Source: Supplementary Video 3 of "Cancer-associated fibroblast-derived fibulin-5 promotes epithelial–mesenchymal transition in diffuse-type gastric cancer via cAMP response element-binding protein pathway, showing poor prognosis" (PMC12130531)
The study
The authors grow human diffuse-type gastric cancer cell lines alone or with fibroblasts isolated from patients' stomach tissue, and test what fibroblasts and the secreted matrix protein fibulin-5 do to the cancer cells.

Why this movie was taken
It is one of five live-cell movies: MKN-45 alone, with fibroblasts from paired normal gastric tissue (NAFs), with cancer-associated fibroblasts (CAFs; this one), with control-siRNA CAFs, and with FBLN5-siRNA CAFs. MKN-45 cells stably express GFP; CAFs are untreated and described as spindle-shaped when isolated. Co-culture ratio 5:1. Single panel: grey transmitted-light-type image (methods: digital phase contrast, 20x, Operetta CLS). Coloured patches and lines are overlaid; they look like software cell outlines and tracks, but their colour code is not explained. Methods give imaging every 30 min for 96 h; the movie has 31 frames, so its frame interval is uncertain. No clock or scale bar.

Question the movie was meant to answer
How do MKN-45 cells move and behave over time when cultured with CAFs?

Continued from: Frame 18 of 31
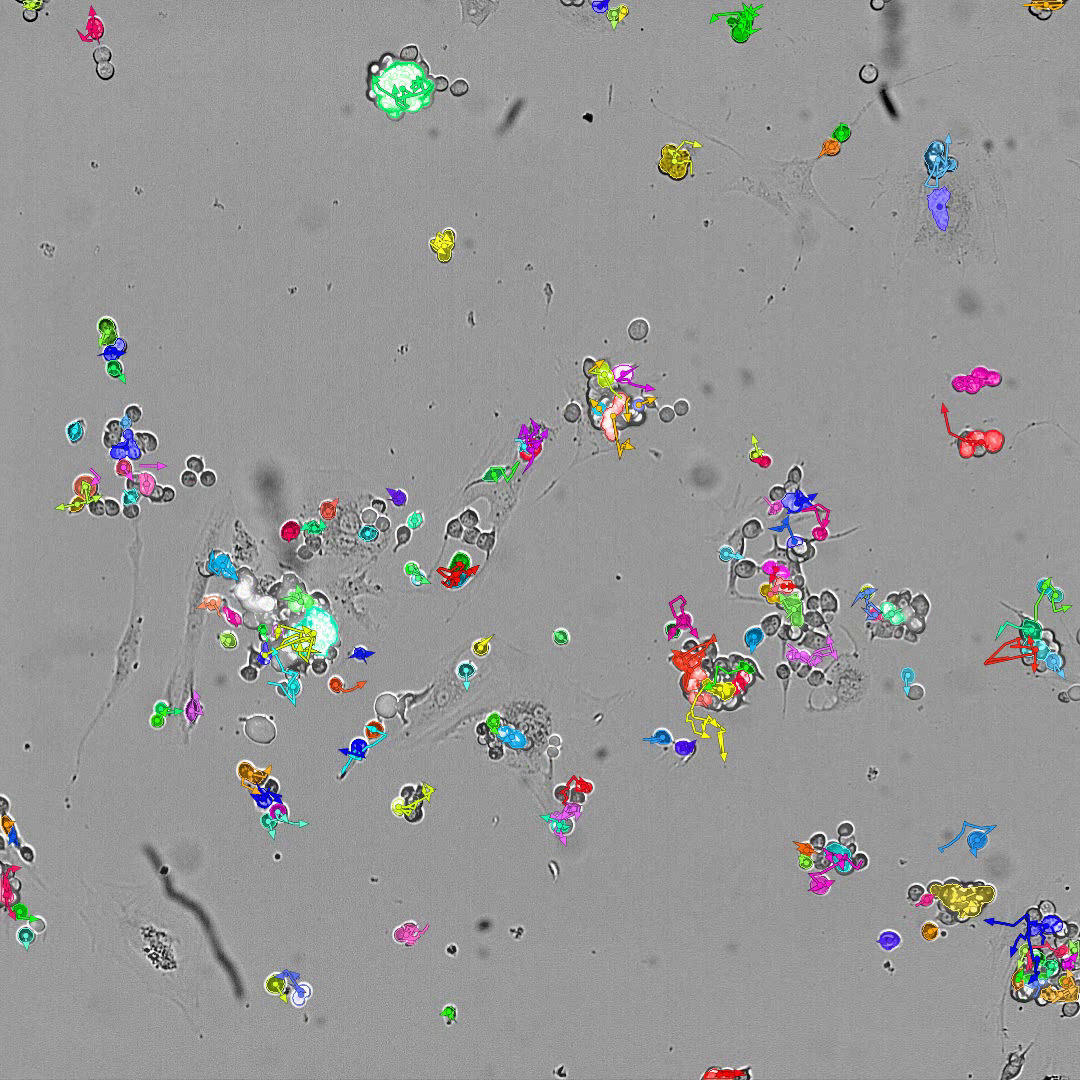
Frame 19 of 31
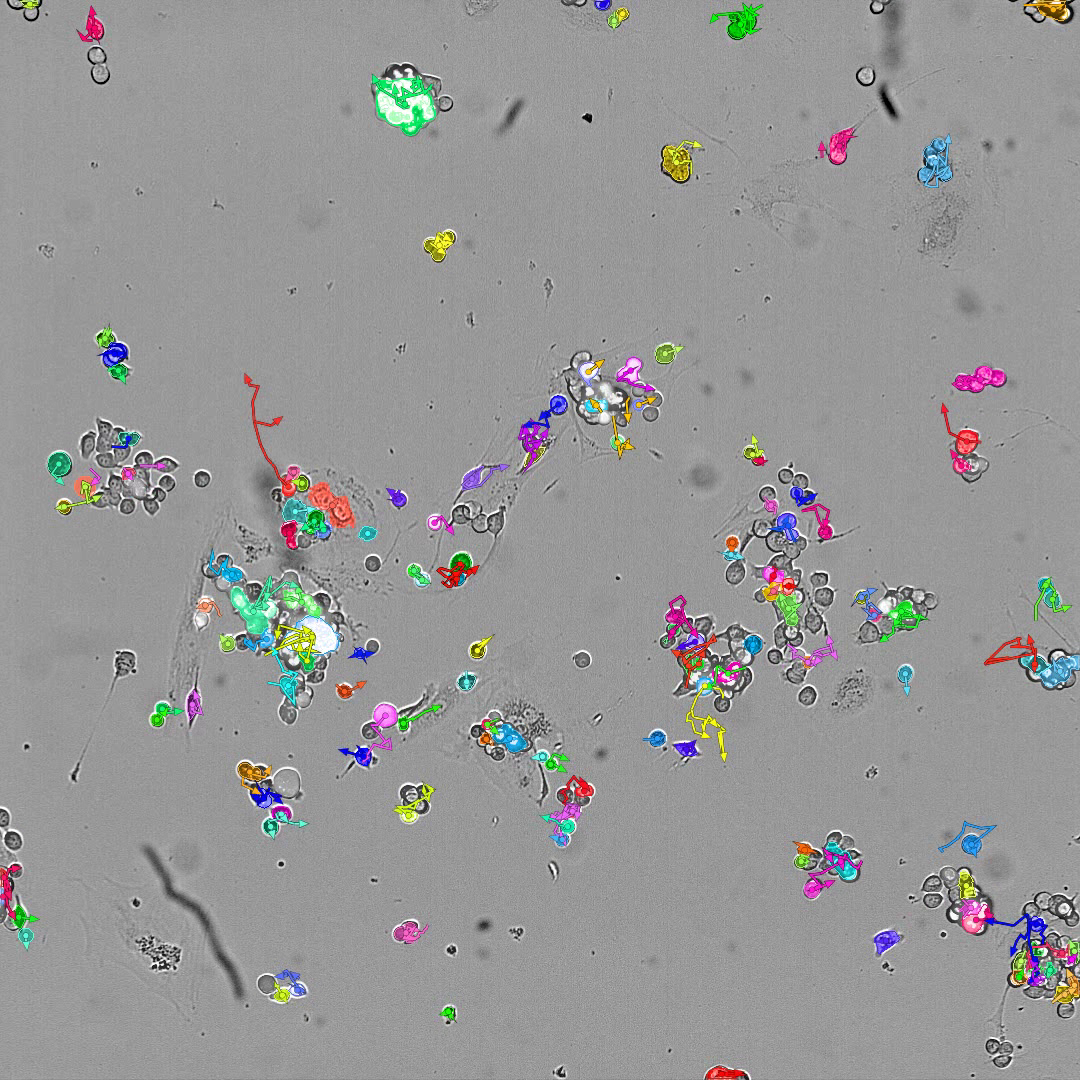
The long spindle CAF gives up its contact almost as soon as it makes it. Its leading process no longer reaches the upper-left group, and the body draws into a small, compact, rounded cell still holding a thin tail. The granular CAF compacted in the same way just before two cells took its place, so this is probably mitotic rounding, though adhesion release with actomyosin contraction could look the same. The MKN-45 cells left behind do not simply round up, and several are angular and loosely spread, so their shape does not need that process to stay attached.

Elsewhere CAFs keep hold of cancer cells. Cells on the central spindle stretch along its axis again, while the cluster at its tip loosens over radiating CAF arms. On the broad CAF beside the big left cluster, scattered cells give way to a bunch on one side, probably gathered by local traction.

The free large pale cell now appears to sit against the group below, so it is only weakly attached and drifts. Drift alone does not tell a dying cell from a poorly adherent living one.

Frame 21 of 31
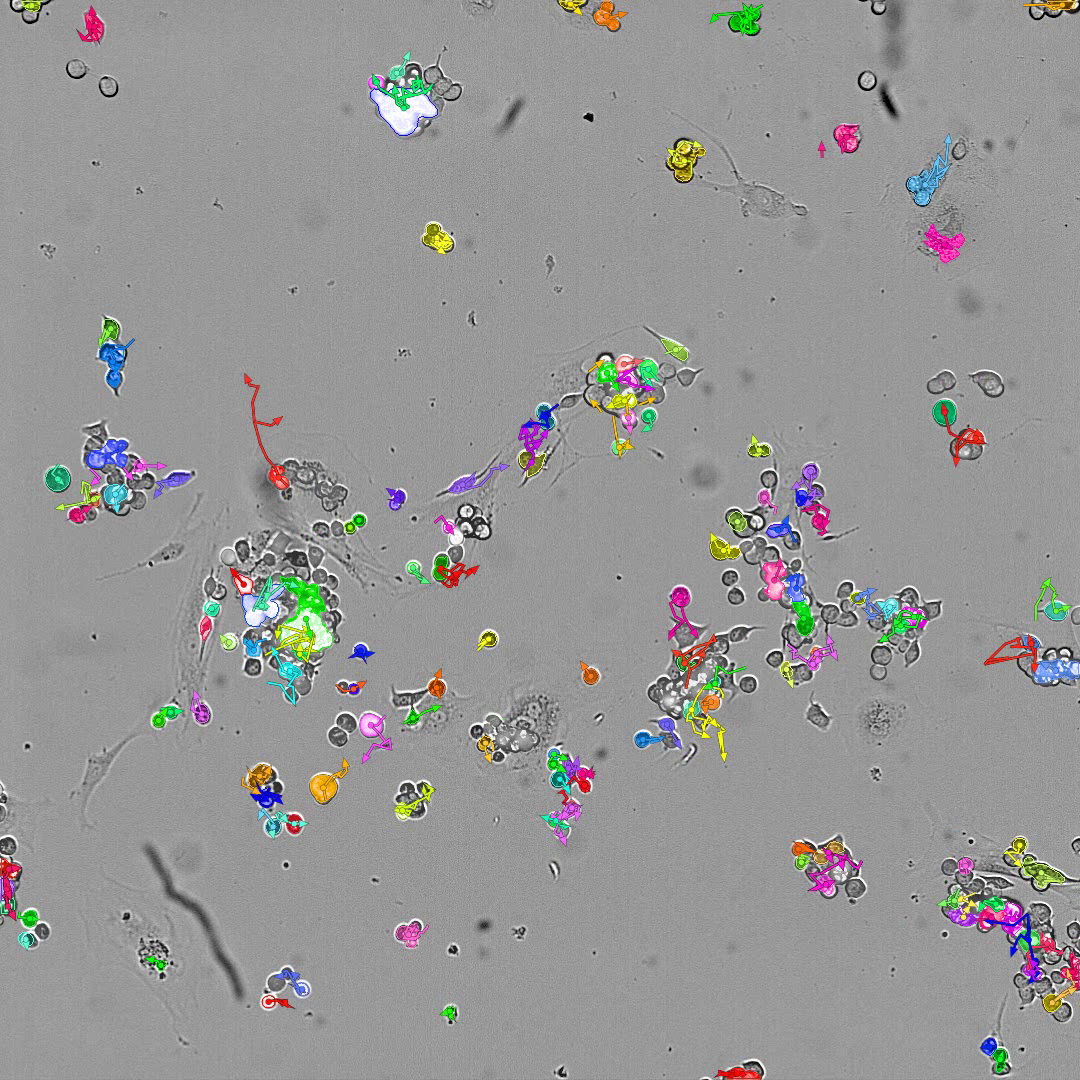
The stroma grows again: the CAF that had compacted into a small tailed body is replaced by two spread, fibroblast-shaped cells, which move apart, so it had probably rounded for mitosis. One points toward the upper-left MKN-45 group, the other extends away below. Division would momentarily loosen a CAF's contacts, then give two cells that can each find new ones.

MKN-45 cells again change shape near fibroblasts. At the tip of the central spindle, round outliers become pointed or spindle-like, and one cell at the edge of the upper-left group stretches out near the incoming CAF. At lower right, elongated cells lie along a CAF that is now clearly visible between clusters. Yet a compact clump at the far right also separates into spread cells with no clear CAF body beside it, so a diffusible signal or intrinsic weak cohesion remains possible.

One large pale cell comes free of its group, and neither pale cell divides. Both stay large and smooth, which fits an enlarged living cell as well as a swelling, dying one.

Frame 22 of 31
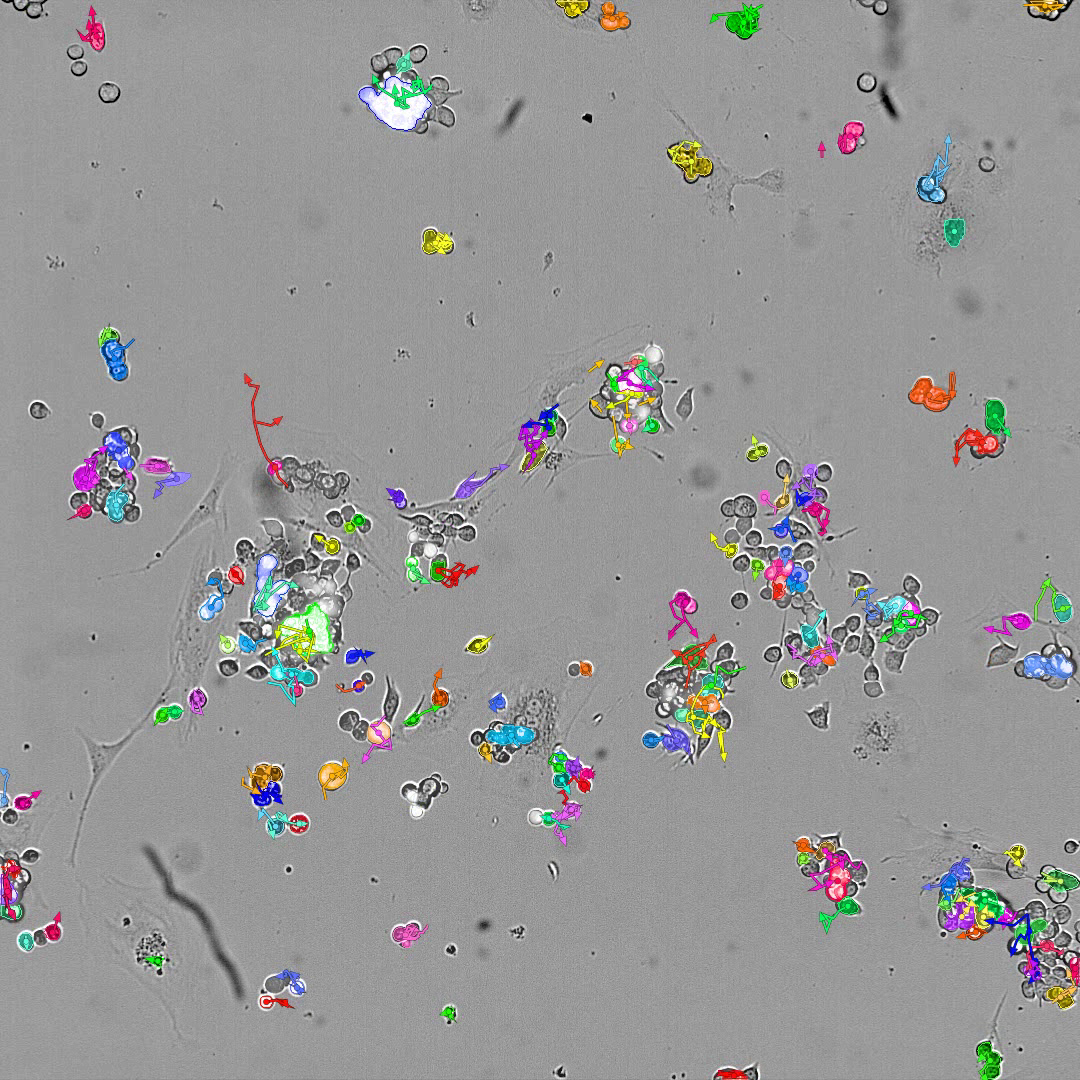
Contact with a CAF process again goes with MKN-45 spreading. The compact, round, bright-edged group between the central spindle and the big left cluster opens within one frame into a fan of pointed, flattened cells against the CAF's edge. The cells probably gained grip on the CAF or its matrix together; how fast they spread cannot be said while the frame interval is uncertain. Beside the granular CAF on the lower thin track, a cell lying flat along its neighbour turns into an upright spindle next to a pale cell.

The two probable CAF daughters diverge further. The upper one becomes branched and shifts toward the big left cluster, and the stretched cell it was approaching shortens to an oval, consistent with reversible elongation. The lower one draws into a long bipolar cell, its upper process reaching the CAF alongside that cluster.

A lone MKN-45 cell touching no visible CAF becomes two, probably by division, and cells at the far right stay pointed without an obvious fibroblast.

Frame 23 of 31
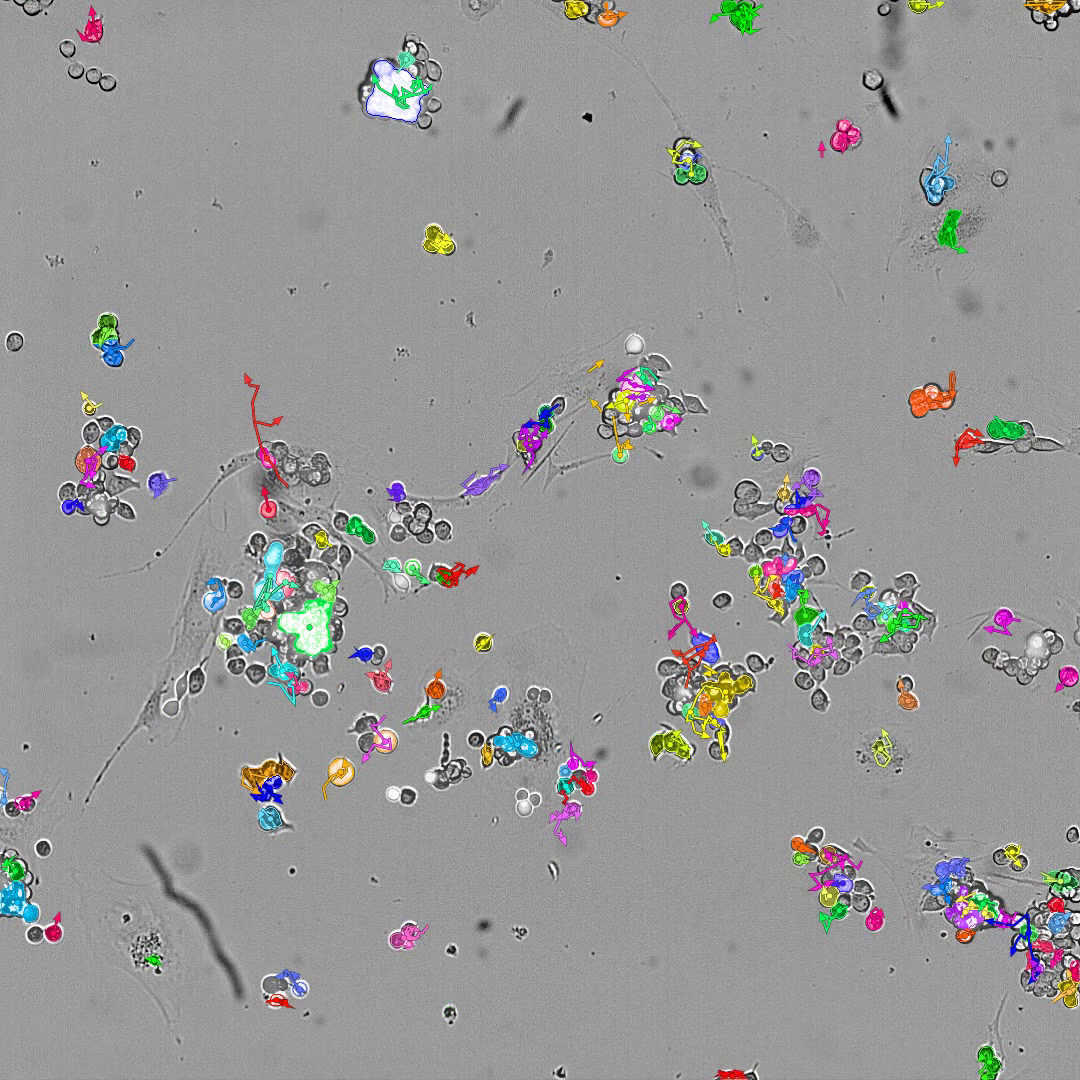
MKN-45 spreading near CAFs again proves short-lived. The fan of flattened cells right of the big left cluster closes back into mostly round cells within one frame, although CAF processes remain close by. The upright spindle beside the pale cell is also lost, leaving angular, shorter neighbours. This fits grip that is repeatedly made and released; both large pale cells persist undivided.

The probable CAF daughters keep moving. The upper one appears to slide under the nearby chain of cancer cells, where granular material now lies, trailing a thin arched process. The lower one carries its body up to the CAF flanking the big cluster, and two MKN-45 cells there are now elongated along it. Near the top, a CAF that had two lobes joined by a narrow neck resolves into two separate thin spindles. This fits the end of a division, but two overlapping cells pulling apart could look the same.

At the far right, one group rounds up and bunches while another stretches into a row beside fine beaded strands. No CAF body lies there, but the strands may be CAF processes, so this row does not show elongation without contact.

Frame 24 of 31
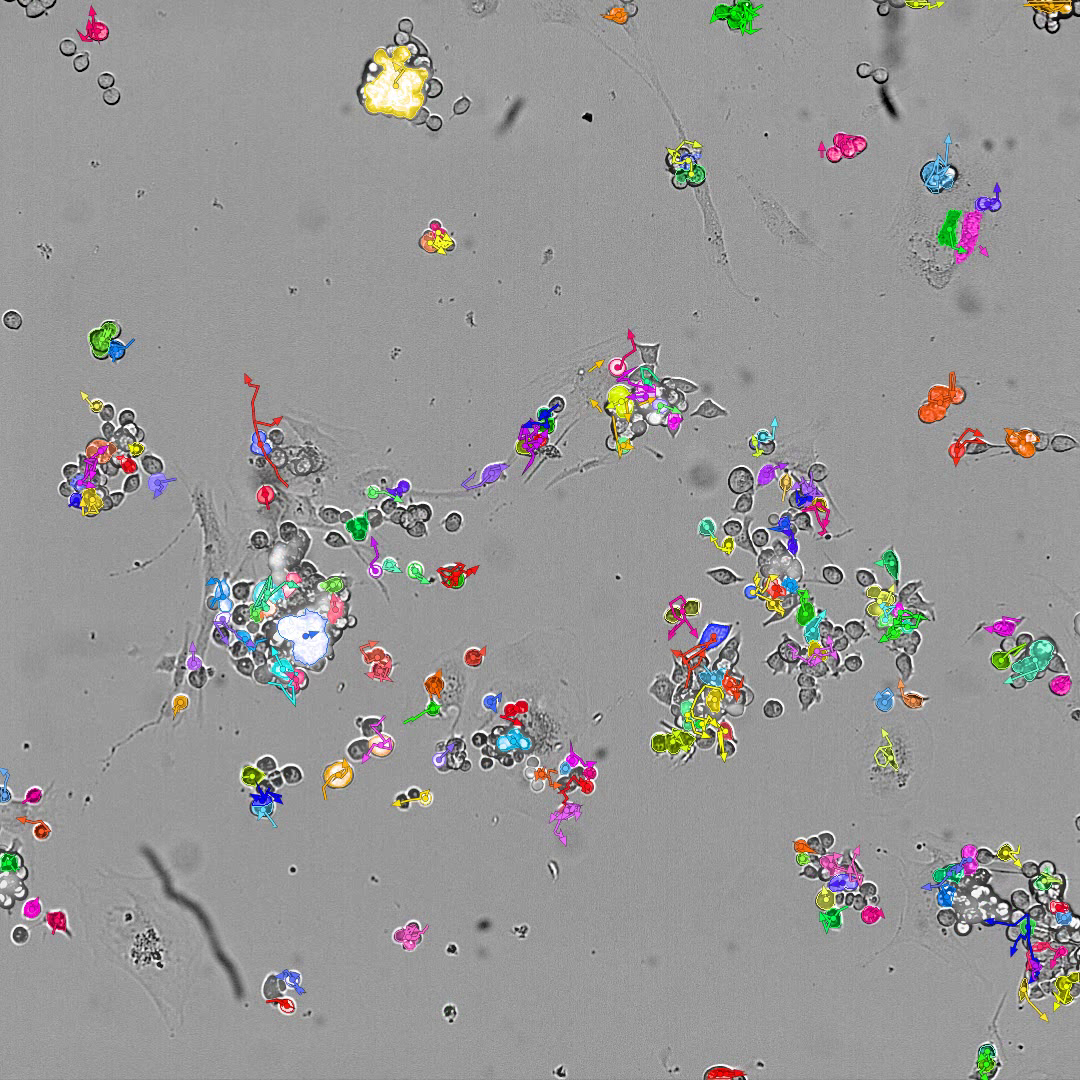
MKN-45 spreading and rounding are out of step across the dish, as expected if each cell's grip is controlled locally. Near the central spindle's tip, cells at the cluster's edge become polygonal and pointed, one of them separated from its neighbours. Many right-central cells also regain tapered ends, reversing their earlier rounding. Meanwhile the two MKN-45 cells stretched along the CAF beside the big left cluster shorten and round, still close to it.

That CAF probably explains their change: its granular body now lies farther up, and its broad lower part has thinned to a beaded tail. This suggests forward movement with rear detachment, which would remove spread surface and tension beneath them. Simultaneous adhesion loss by the cancer cells is also possible.

Near the top, the second thin spindle broadens and stays separate from its neighbour, so there are two distinct CAFs, though division remains unproven. A lone MKN-45 cell nearby, with no visible CAF, is replaced by two smaller cells, probably by division. Both large pale cells remain undivided.

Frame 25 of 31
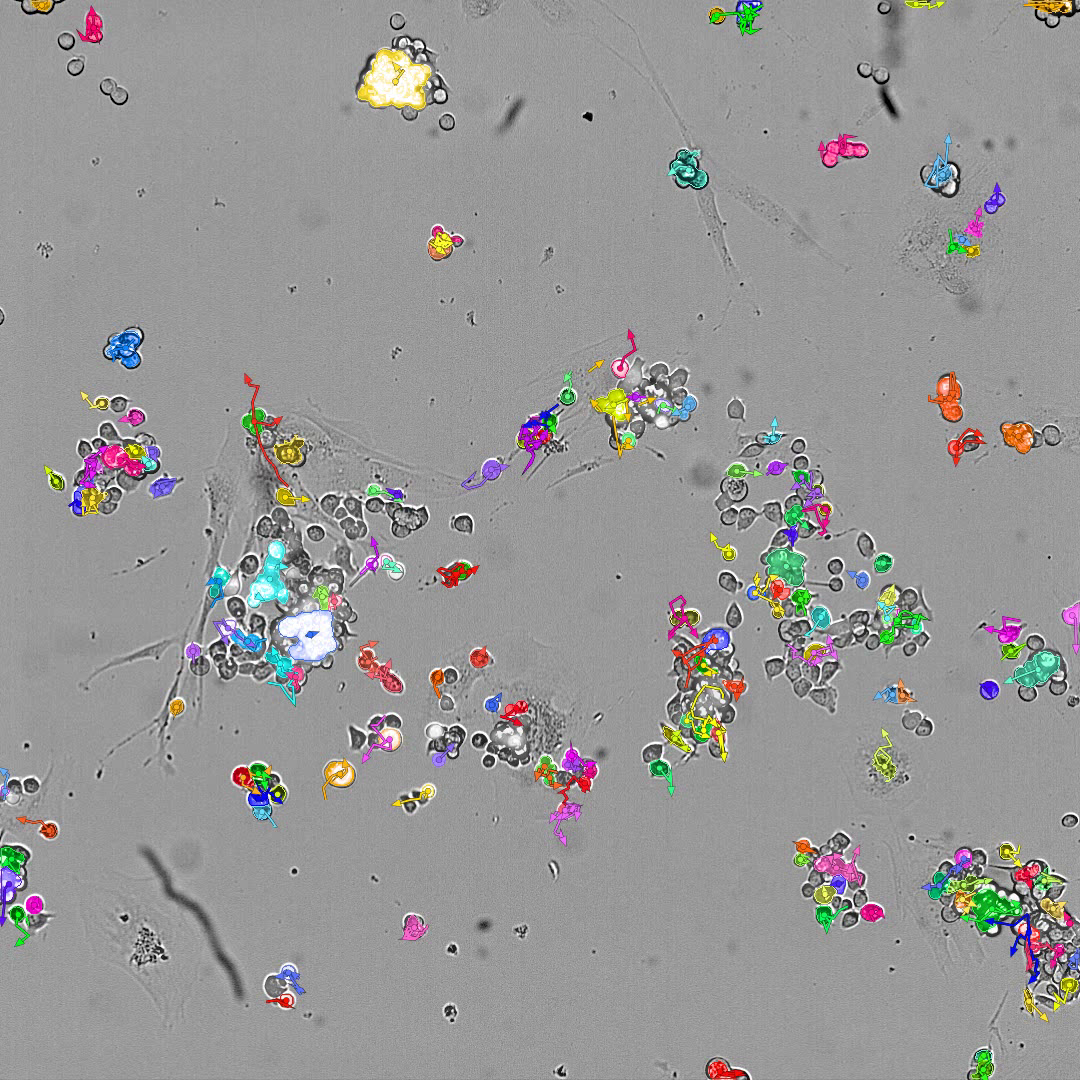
The CAFs at the flank of the big left cluster spread onto new ground below and beside it. A spindle-shaped body now reaches sideways onto bare substrate and ends in a spread foot, and the beaded tail below thickens into several prongs. These may be two small CAFs, one from a division between frames or from sliding out along the flanking CAF, since two parallel fibroblast bands now lie beside the cluster. They could also be two fresh arms of one cell, regrowing along a strand that stayed adherent.

The MKN-45 cells there do not follow either extension. They stay by the cluster's edge, where some loosen, while the row above the cluster gathers into a compact bunch near the overlying CAF. At the central spindle's tip, the pointed outliers draw back against the core, and the stretched row at the far right shortens with no clear CAF body. Elongation thus reverses in several places, and CAF protrusion alone does not pull cancer cells outward. Both large pale cells remain undivided.

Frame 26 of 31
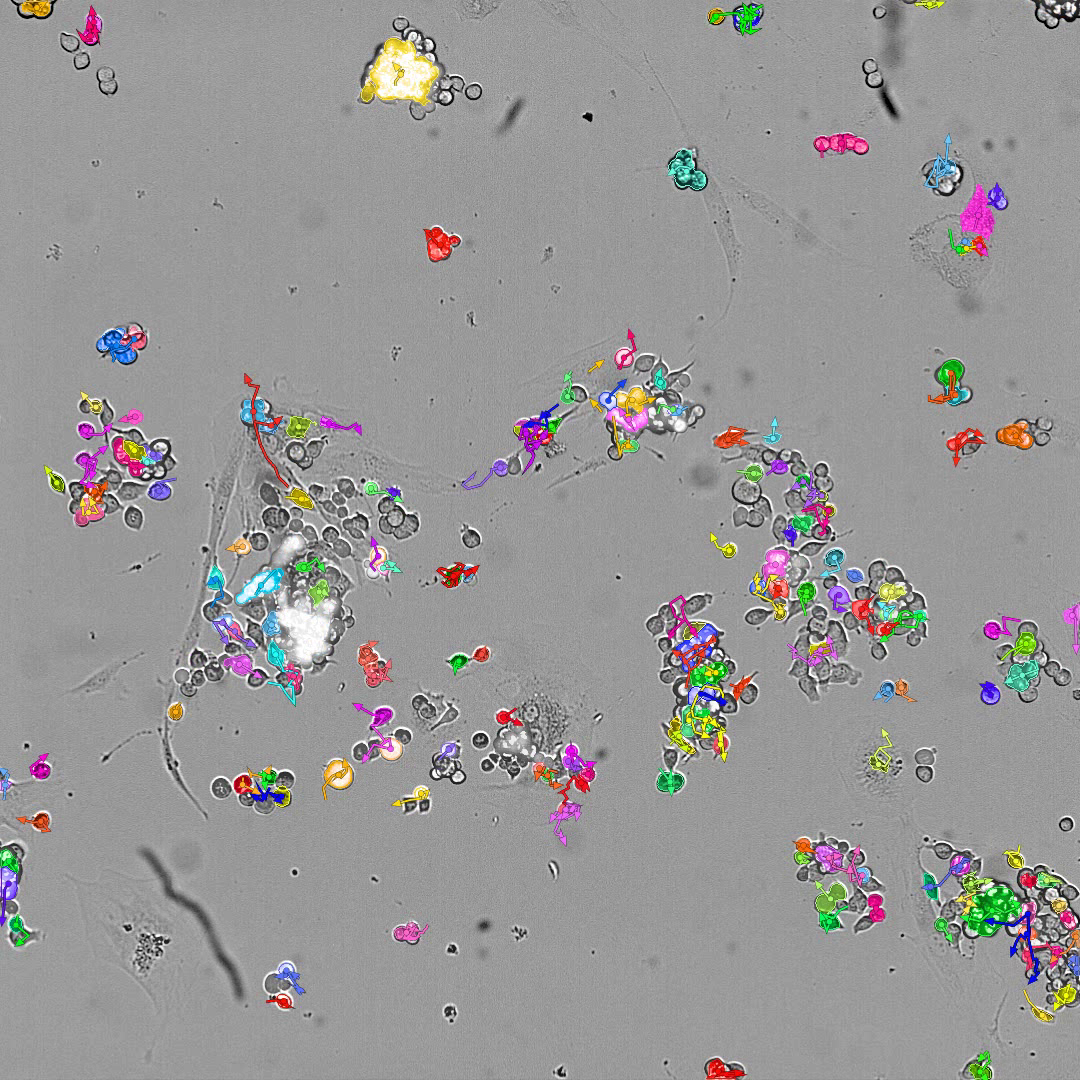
The CAFs beside the big left cluster resolve their branching: the prongs give way to one long, tapered process. The sideways spindle loses its visible link with the flank and lies alone as a faint, tapered body. It was therefore probably a small separate CAF, not an arm, although a thin link may still join them. CAFs here sample the substrate and keep only some of their extensions.

MKN-45 cells above the cluster loosen again into a spaced fan, and a slender cell now lies along the overlying CAF, probably regaining grip. Nearer the granular CAF, a compact pair opens into thin-margined, pointed cells. Beside them, where one round cell was, two small cells are joined by a thin strand. This is probably late division with an intercellular bridge, though two cells meeting could look similar. Both large pale cells persist undivided.

